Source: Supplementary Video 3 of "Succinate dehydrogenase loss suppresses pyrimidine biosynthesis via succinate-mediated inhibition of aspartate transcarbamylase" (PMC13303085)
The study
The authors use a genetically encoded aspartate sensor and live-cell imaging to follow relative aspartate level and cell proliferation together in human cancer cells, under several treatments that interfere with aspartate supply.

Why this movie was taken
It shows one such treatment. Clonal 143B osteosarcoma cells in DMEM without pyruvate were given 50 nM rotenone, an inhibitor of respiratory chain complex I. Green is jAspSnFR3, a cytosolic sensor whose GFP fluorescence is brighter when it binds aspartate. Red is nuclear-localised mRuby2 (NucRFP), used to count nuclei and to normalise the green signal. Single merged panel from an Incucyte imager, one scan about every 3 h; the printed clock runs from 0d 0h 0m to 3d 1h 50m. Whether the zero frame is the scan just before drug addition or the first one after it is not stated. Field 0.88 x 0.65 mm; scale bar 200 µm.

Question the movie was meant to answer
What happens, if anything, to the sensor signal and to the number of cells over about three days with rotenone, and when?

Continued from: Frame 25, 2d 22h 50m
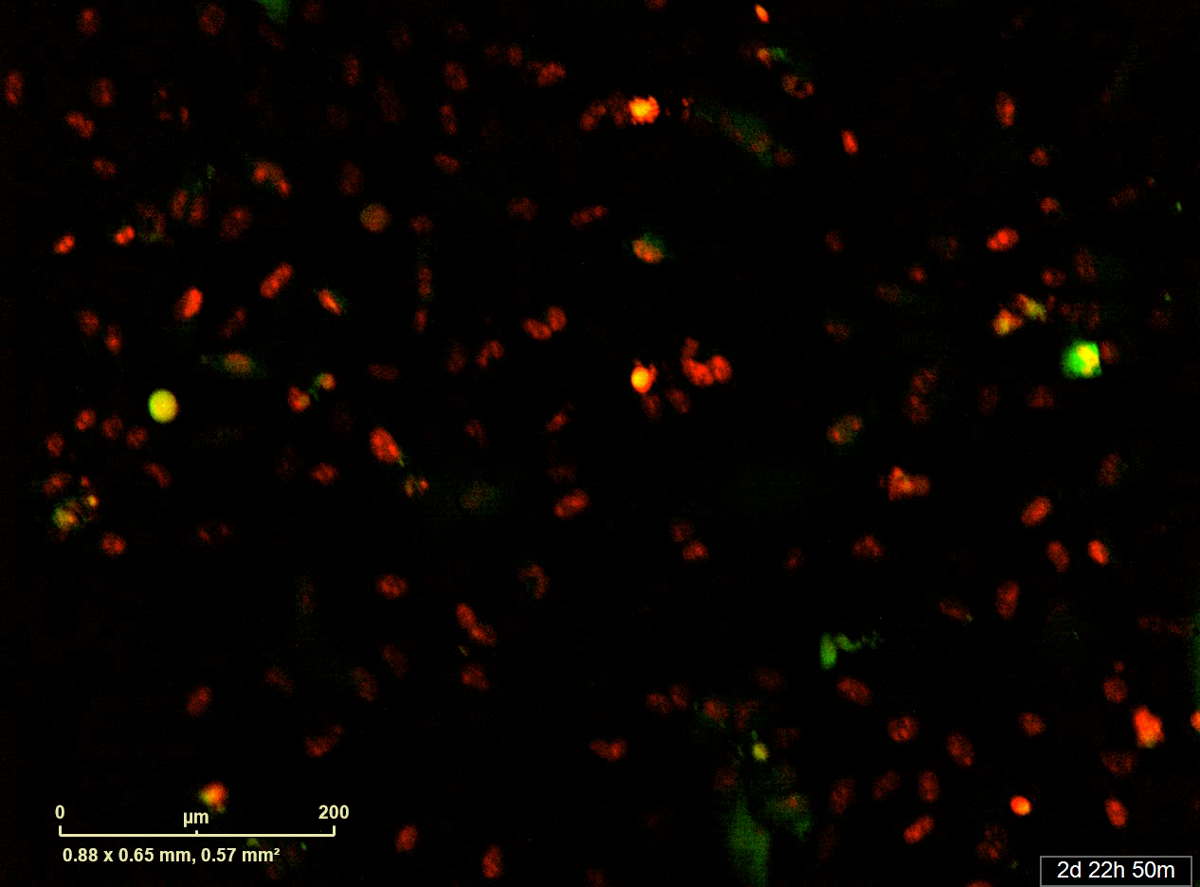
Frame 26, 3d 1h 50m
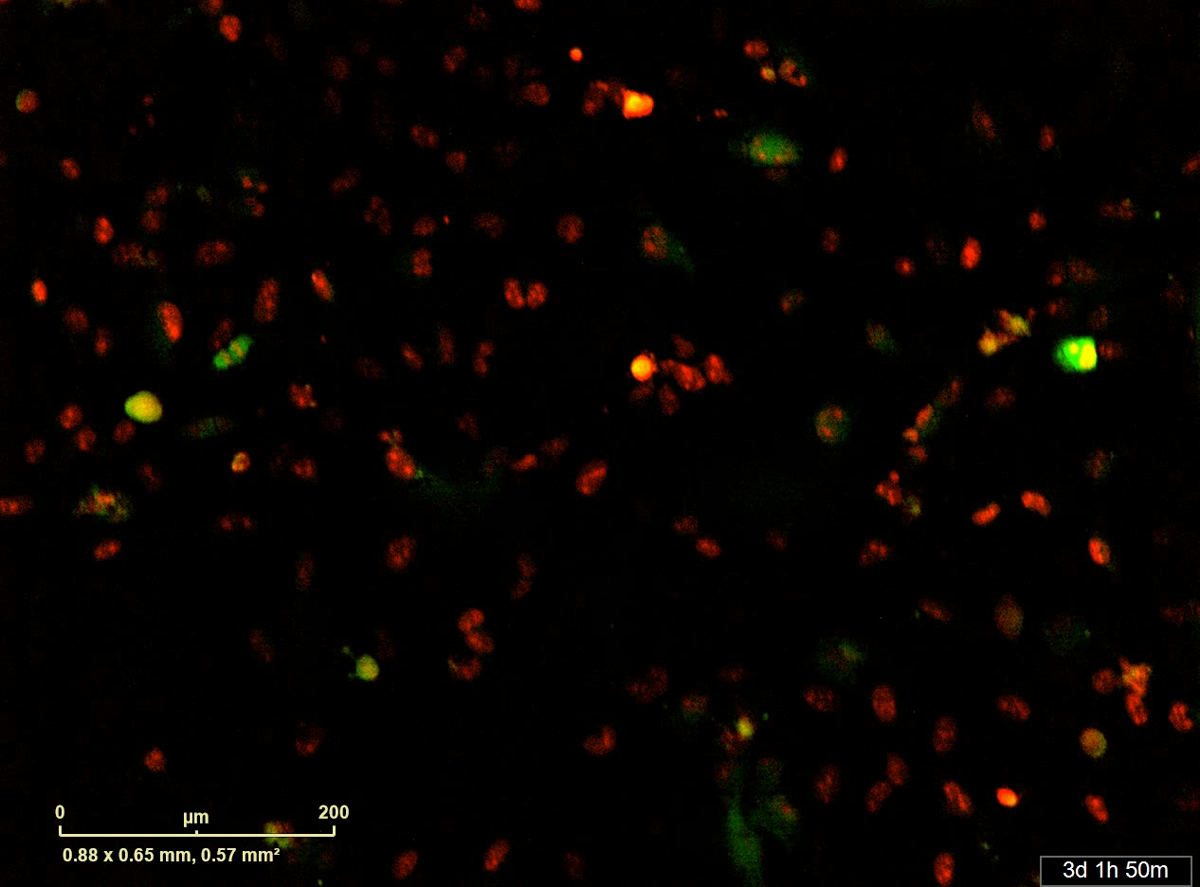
Cytosolic aspartate ends the movie low in most cells, without the general recovery that would indicate adaptation to complex I block, and cells are still cycling slowly. Just above the left sphere, a spread cell has probably given way to a tight pair of sensor-bright bodies, each with its own bar of mRuby2, as in telophase or cytokinesis. Their jAspSnFR3 brightness again fits compaction. The dim upper-left round body was probably mitotic too, as two faint adjacent nuclei now lie at its place.

The left sphere remains undivided with mixed signals after three hours, so mitosis is delayed there, or the cell is stressed. The right-cluster sphere hasn't spread, so reattachment is unsupported. The upper-central flat cell brightened as it contracted, which is weak evidence for recovery.

Fragments persist beside the crenated upper-central mass, consistent with death. Across three days, sensor signal fell early and stayed low, while nuclei about doubled, with most of that gain in the first day or two and only slow growth afterwards as divisions and losses continued.

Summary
Proliferating 143B cells draw on aspartate for protein and nucleotide synthesis, and they need NAD+ to make the oxaloacetate that becomes aspartate. Rotenone blocks NAD+ regeneration at complex I, and pyruvate-free medium removes an alternative electron acceptor. At 0h, jAspSnFR3 was visible in most cells. By 1h 50m the signal around nuclei had fallen to under half, including in cells that stayed flat. It kept falling to below a fifth by 10h 50m and was near its floor by about 14-17h. That state lasted to 3d 1h 50m, with only scattered brighter cells, many of them rounded or dying and therefore thick. In another cell line, H1299, 30 nM rotenone likewise brought the sensor to a steady low level in about 20 h (PMC10942590).

Division did not stop: mitotic rounding and daughter pairs recurred throughout, alongside blebbing and fragmentation. Nuclei rose to about 1.5-1.6 times the starting number by 1d 1h 50m, about 1.8-2 times by 1d 22h 50m, and about twice by 3d 1h 50m. Growth therefore slowed step by step after the sensor had already fallen. Probably a limited aspartate supply persists and supports slow cycling.

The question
The movie answers this largely. Sensor signal falls between 0h and 1h 50m, reaches its low level by about 14-17h, and shows no general recovery to 3d 1h 50m. Retained mRuby2 and an initially steady background glow argue against a focus or lamp fault for the early fall. The sensor's response to physiological pH shifts is much smaller than its aspartate response (PMC10942590), but cell thickness affects single-cell brightness.

Cell number about doubles in three days, with division and death both continuing. A companion movie from the same study, on the same clock and with its sensor signal retained (probably the untreated control, though that is not stated here), shows nuclei rising about eightfold, doubling roughly daily. The two fields grow at similar rates to about 11h, then part: about 1.3-1.4 against 1.7 times by 19h 50m, and about 1.6 against more than 2 times by 1d 1h 50m. So proliferation slows later than aspartate falls. These are single fields, and migration and multinucleate cells blur the counts; the movie alone does not show that low aspartate causes the slowing.

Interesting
1. A few flat cells keep sensor signal, notably in the lower centre from 1d 22h 50m to 3d 1h 50m. They may retain or recover aspartate, or simply express more sensor; the largest shows almost no nuclear mRuby2, so its two markers are poorly matched. Confidence is low. Another companion movie shows field-wide sensor loss and return, so a general recovery would have been visible here. Tracking the sensor/mRuby2 ratio per cell, beside an aspartate-insensitive sensor, would separate these.

2. Cells divide while their sensor is dim, as when two faint nuclei replaced the dim round body at upper left by 3d 1h 50m. Aspartate may limit cycle rate without acting as an on/off gate, and stored products made from it may carry the cells through the first hours. Confidence in the divisions is moderate, in the interpretation low. A cell-cycle reporter with lineage tracking, plus added aspartate, would test it.

3. Large-nucleated and multinucleate cells round for hours, then become lobed clumps or collapse (left and right clusters, 16h 50m to 1d 16h 50m). The right-hand cell already had a curved, lobed nucleus at 0h, so pre-existing abnormality is likely there; nucleotide shortage could add to it. Rotenone's microtubule effect is a weaker candidate at 50 nM, since microtubules were reported intact in COS-7 cells at 100 nM (PMC5539279). Confidence is moderate for the behaviour, low for the cause. Comparing piericidin, pyruvate rescue and vehicle, with tubulin and DNA-damage markers, could distinguish these.

